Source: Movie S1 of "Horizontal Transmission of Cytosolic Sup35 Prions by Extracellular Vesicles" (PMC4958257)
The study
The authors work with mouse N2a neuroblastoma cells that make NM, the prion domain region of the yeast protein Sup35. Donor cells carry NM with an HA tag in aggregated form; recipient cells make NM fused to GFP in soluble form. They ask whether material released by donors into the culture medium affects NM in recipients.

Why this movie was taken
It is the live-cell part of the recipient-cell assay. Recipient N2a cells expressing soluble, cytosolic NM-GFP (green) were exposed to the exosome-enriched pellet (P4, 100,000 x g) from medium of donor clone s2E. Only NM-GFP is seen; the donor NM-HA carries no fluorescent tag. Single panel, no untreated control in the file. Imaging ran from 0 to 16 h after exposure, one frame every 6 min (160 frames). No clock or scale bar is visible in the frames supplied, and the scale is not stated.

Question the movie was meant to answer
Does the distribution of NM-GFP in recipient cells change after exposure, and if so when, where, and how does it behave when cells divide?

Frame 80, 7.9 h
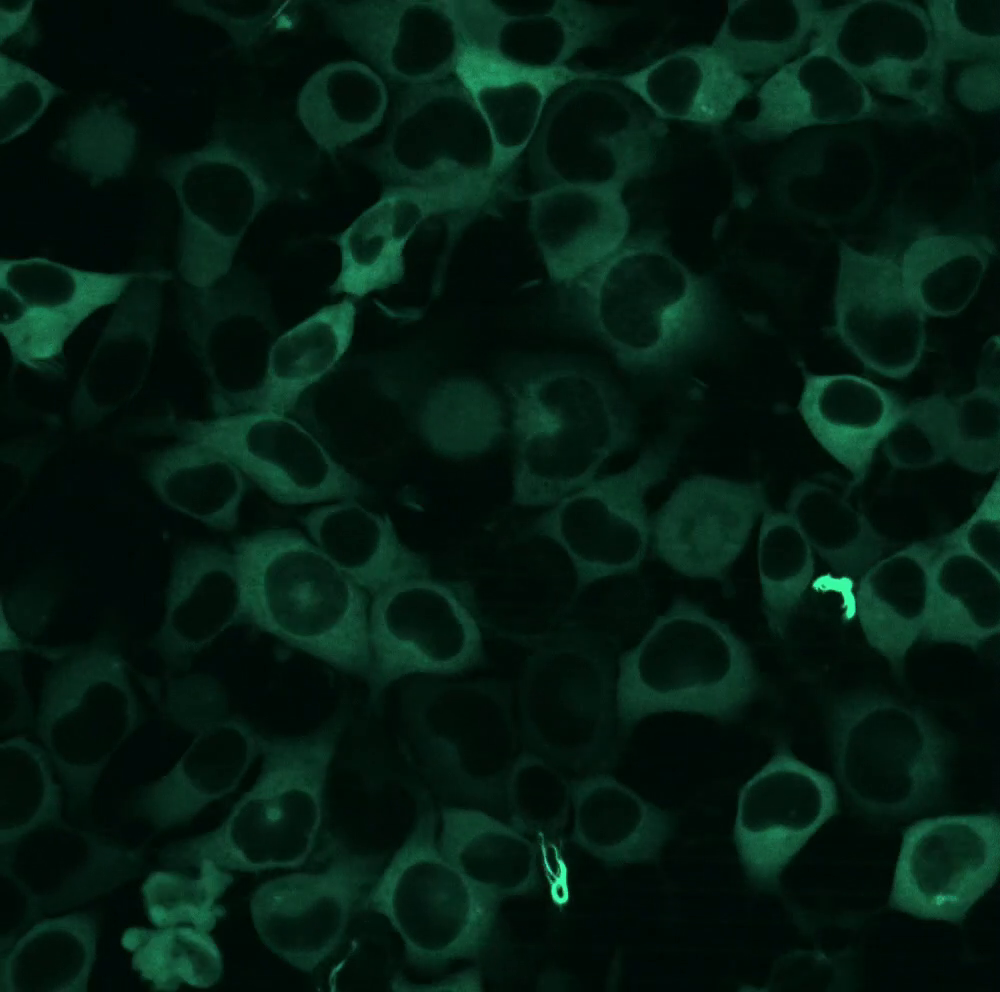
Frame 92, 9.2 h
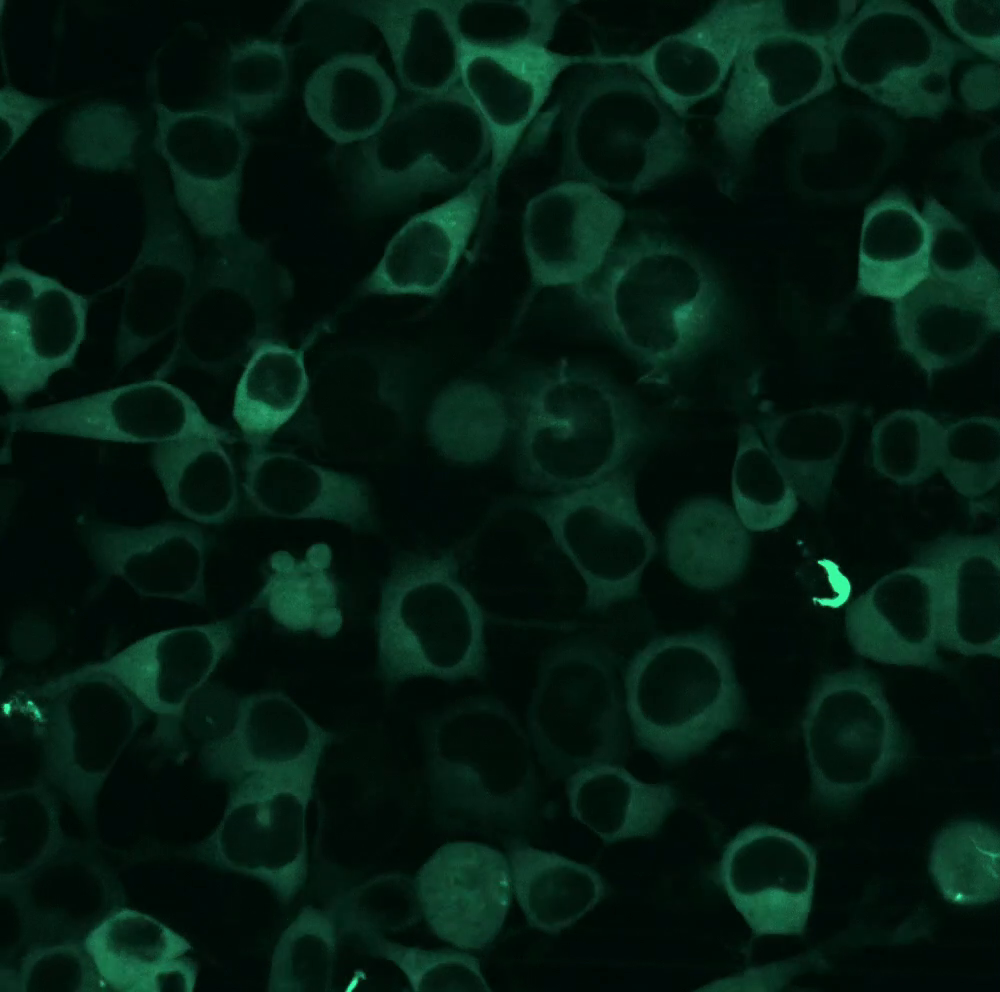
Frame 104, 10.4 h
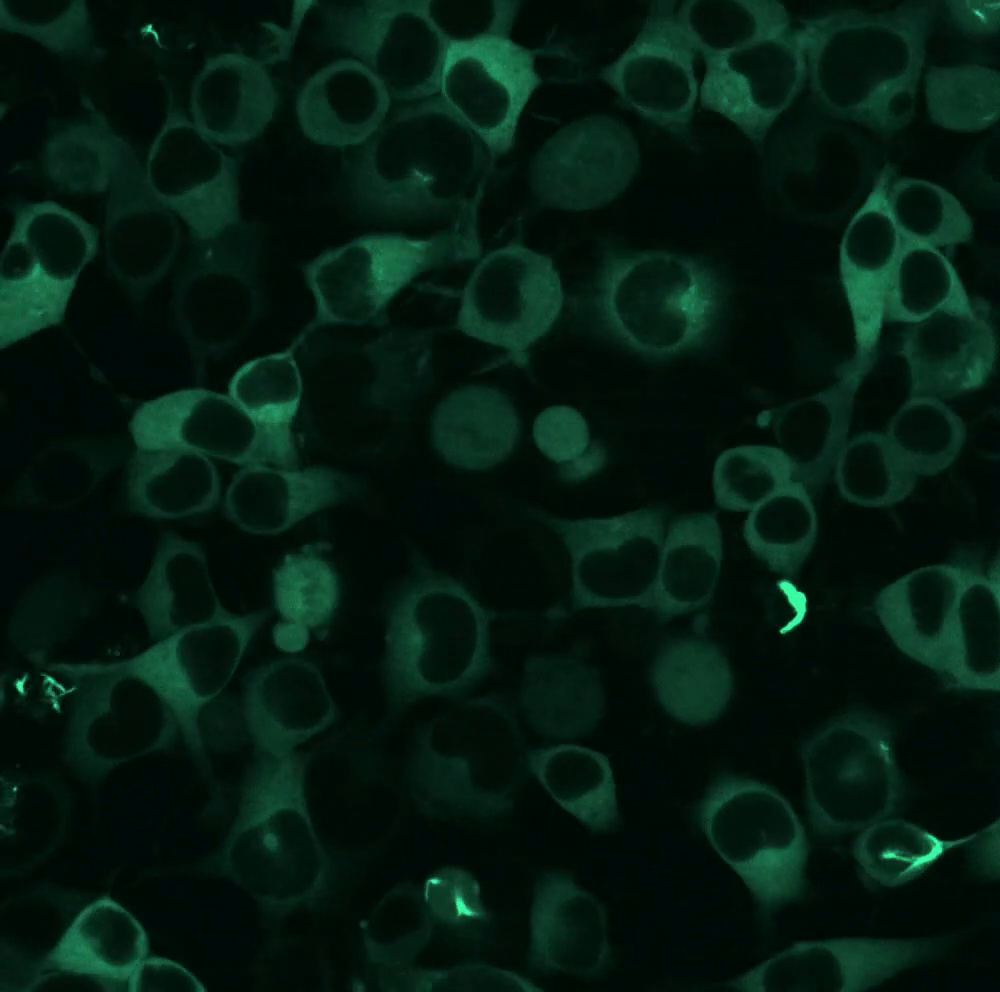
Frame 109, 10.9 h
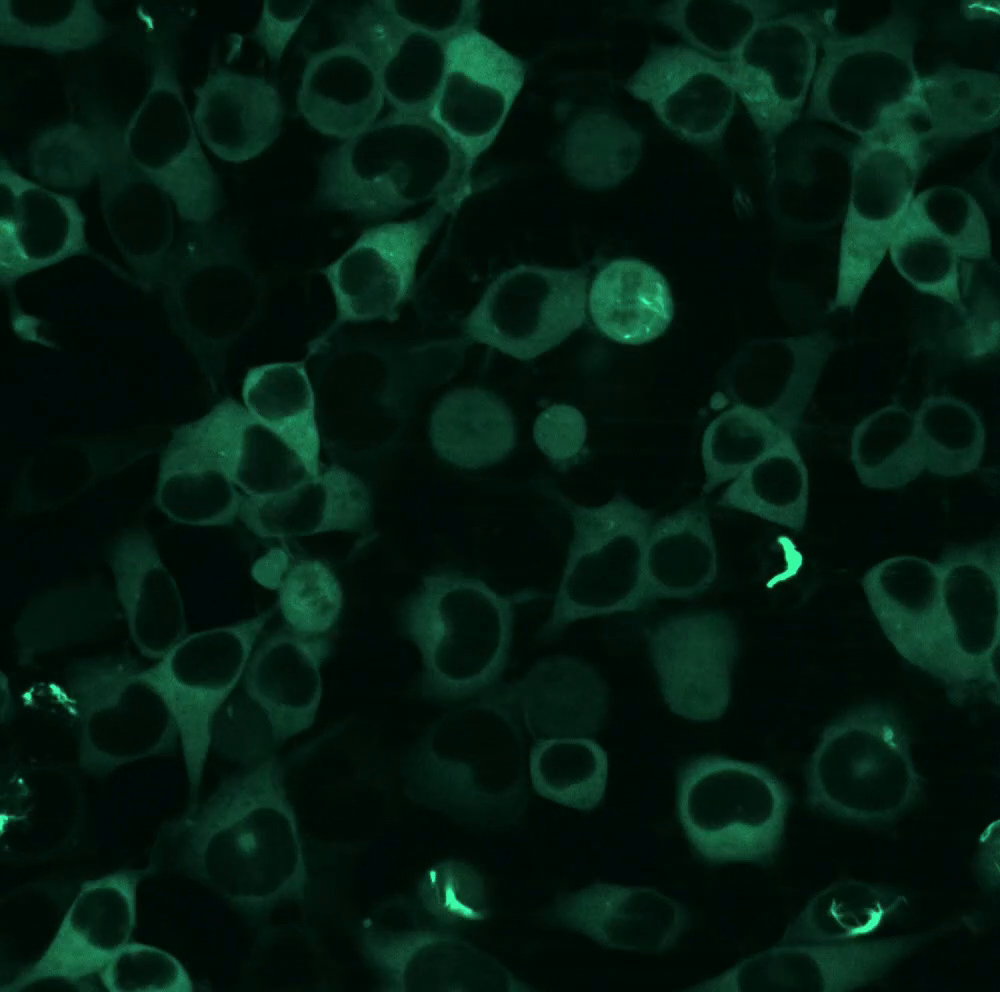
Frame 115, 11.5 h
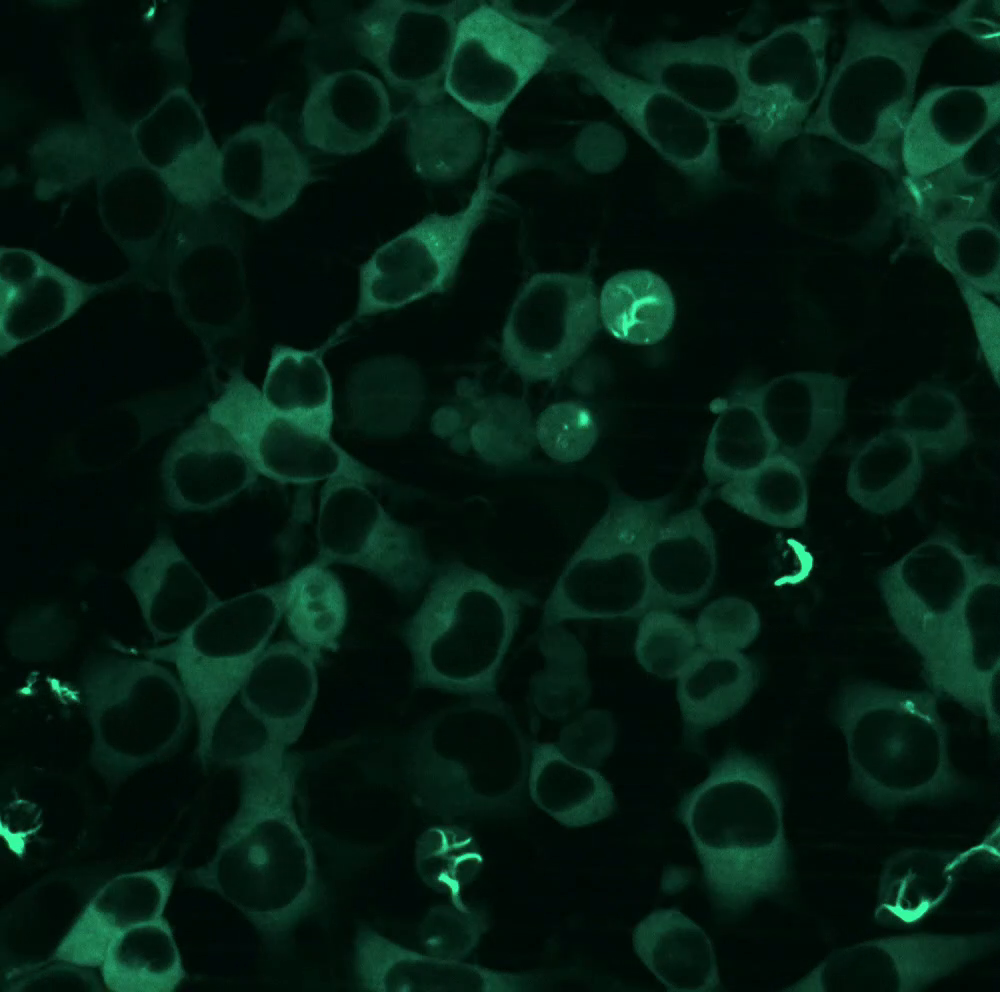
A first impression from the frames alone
A central spot in the nucleus precedes unusually long mitoses, with or without aggregates. Seen: a central spot lies within the nuclear outline of the central-cluster cell before it rounds at 8.2 h, the right-of-upper-centre cell at 10.5 h just before nuclear exclusion is lost, and the dim lower-right cell at about 10-11.5 h before its loss at 11.7 h. Their mitoses last about 5 h, more than 5 h and nearly 4 h, against 1.1-1.7 h in many other cells. Inference: a cytoplasm-filled, perhaps centrosome-containing, invagination of a large or doughnut-shaped nucleus may mark abnormal ploidy or spindle poles. This would confound the suggested link between aggregates and mitotic delay. The isolated bilobed-nucleus cell divides in about 1.5 h, so the rule is not absolute.

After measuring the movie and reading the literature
Bright nuclear spot does not reliably mark slow divisions
In one movie of mouse neuroblastoma cells, 3 of 5 cells with a bright spot enclosed in the nucleus before division were slow to divide, against 2 of 15 without one, which is suggestive but too few to prove a link, and the slowest cell had no such spot.

NM-GFP is excluded from N2a nuclei, so loss of the dark nucleus marks mitotic entry and its return marks exit. The claim was that a bright spot inside the nucleus announces an unusually long mitosis.

What cannot be tested comes first. The file has no DNA, lamin or centrosome marker, no z-stack and no untreated field, so ploidy and spindle poles remain inference. The testable part, spot against duration, came out suggestive but not significant: 3 of 5 spot cells took 3 h or more, against 2 of 15 without one (p 0.053 to 0.073).

The spot is real in two of the three named cells. In the central-cluster cell a notch moves inward and becomes a central spot before the envelope opens at frame 81; the dim lower-right cell does the same. Their mitoses last about 4.5 and 3.0 h, shorter than stated. The third cell has an open cleft with a fibrillar patch rather than a central spot, and aggregates hide its exit. Counting it as a slow spot cell moves p to 0.026, so the conclusion depends on one ambiguous cell.

Exceptions run both ways. Two spot cells divided in 1.6 and 1.7 h. The slowest, 10.1 h, had a small kidney-shaped nucleus and no enclosed spot, and another slow cell (3.3 h) had only a cleft. Removing the 10.1 h cell strengthens the trend (rho 0.59, p 0.015), which speaks against a flat null. The lower-left cell carried its spot for 16 h without dividing.

Open clefts are widespread, but enclosed spots are not: 2 of 38 nuclei at one time. Fig 1 shows NM-GFP in clefts of Hoechst-stained nuclei, with kidney nuclei in the control as well. Neuro-2a is hyper-tetraploid. Nuclei with cytosol-filled holes are a known instability marker, and invaginated nuclei after mitotic slippage are published. Only a per-cell link to slow mitosis would be new, and it is unproven here.

The warning about aggregates holds in a narrow form. Four of five slow mitoses began with no visible aggregate, and those with one before exit were slow in 1 of 5, against 4 of 15 (p 0.63). This small sample does not exclude an aggregate effect. The paper reports no mitotic timing in the text passages searched or in Figs 1, 2, 4 and S1.

In the lower-left cell the spot itself doubles in brightness after frame 136 and becomes an aggregate. That is one cell, with no marker of what sits there.

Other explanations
1. Enclosed spot marks abnormal ploidy or spindle poles and predicts delay (about 25%). For: 3/5 against 2/15; M19, if counted, gives p=0.026. Against: M12 and M26 ordinary; M3 and M22 slow without it; p=0.14 for persistent spots only; area not correlated.
2. Out-of-focus cytoplasm over an ordinary nucleus (about 10% as the whole account). Against: in M14, M20 and the lower-left cell the spot is compact, reaches or exceeds local cytoplasm (M20 median index 1.41; lower-left 94 against 58 at f10), and in M14 and M20 grows from a notch. For: diffuse patches in M6 and M15; no z-stack.
3. NM-GFP concentrated at a pericentriolar site, or an early aggregate (open for the lower-left cell only). For: brighter than nearby cytoplasm throughout, 78 at f1, 99 at f136, 199 at f160. Against: M14's spot showed no aggregate before mitosis. No marker.
4. Aggregates cause the delays: not supported (1/5 against 4/15) but underpowered. Light or treatment causes them: no control, cannot exclude.

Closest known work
Nearest opened: PMC10822581, toroidal nuclei, doughnut-like with a void holding cytosolic components, as a chromosomal-instability marker, found in 80% of screened lines. Same: cytoplasm-filled nuclear hole tied to instability. Differs: a counting tool for DAPI images; no per-cell mitotic timing in the passages read. What would be new is only the per-cell link from hole to slow mitosis, and that is unproven here.
PMC13672370 (opened): mitotic slippage gives tetraploid nuclei with microtubule-driven invaginations. Differs: invagination follows abnormal mitosis rather than predicting the next.
PMC11593031 (opened): Neuro-2a hyper-tetraploid and unstable.
PMC10257419 (opened): untreated diploid and tetraploid HAP1 mitoses average 34 and 30 min (NEBD to anaphase), against ploidy alone lengthening mitosis.
PMC3208627 (opened): multipolar mitosis in human and mouse tetraploid cells; no nuclear spot in the passages read.
PMC1750924 (abstract only): aggresome-bearing cells can undergo normal mitosis. PMC9033585 (abstract only): aggresomes assemble at the centrosome. PMC8032240, the original toroidal-nucleus paper: not available.

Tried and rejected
Against my reading: the spot/slow lean (p 0.053-0.073 on resolved cells), p=0.026 if M19 is a long spot cell and 0.020 if M18 is also taken as cleaved at f110; enclosed spots rare in interphase, 2 of 38, which corrects an earlier statement that spots are common (clefts are).
An earlier 3/5 against 4/16 used nominal durations I assigned to M18 (3.5 h) and M19 (5.4 h); replaced by resolved-only counts.
rho 0.56-0.59 (p 0.02-0.03) for spot, enclosure and area came from a subset that also dropped M3 and M10, whose outlines look sound; dropping M3 alone gives enclosure p=0.015, so the null rests partly on one 10 h cell.
The automated index called M8 and M16 enclosed (open clefts by eye) and failed to keep M12; visual calls were used, so some subjectivity remains.
First segmentation failed; outlines fail for M22 and M25. Automatic whole-field spot search missed M14 and M20, its positive controls.
M7 enters at about f53 with no spot; exit not fixed. M4 could not be scored. M18 unresolved: two bodies at f110-112, then a small round body to f138. M23 and M24 still mitotic at the end. Edge and very dim mitoses not scored.

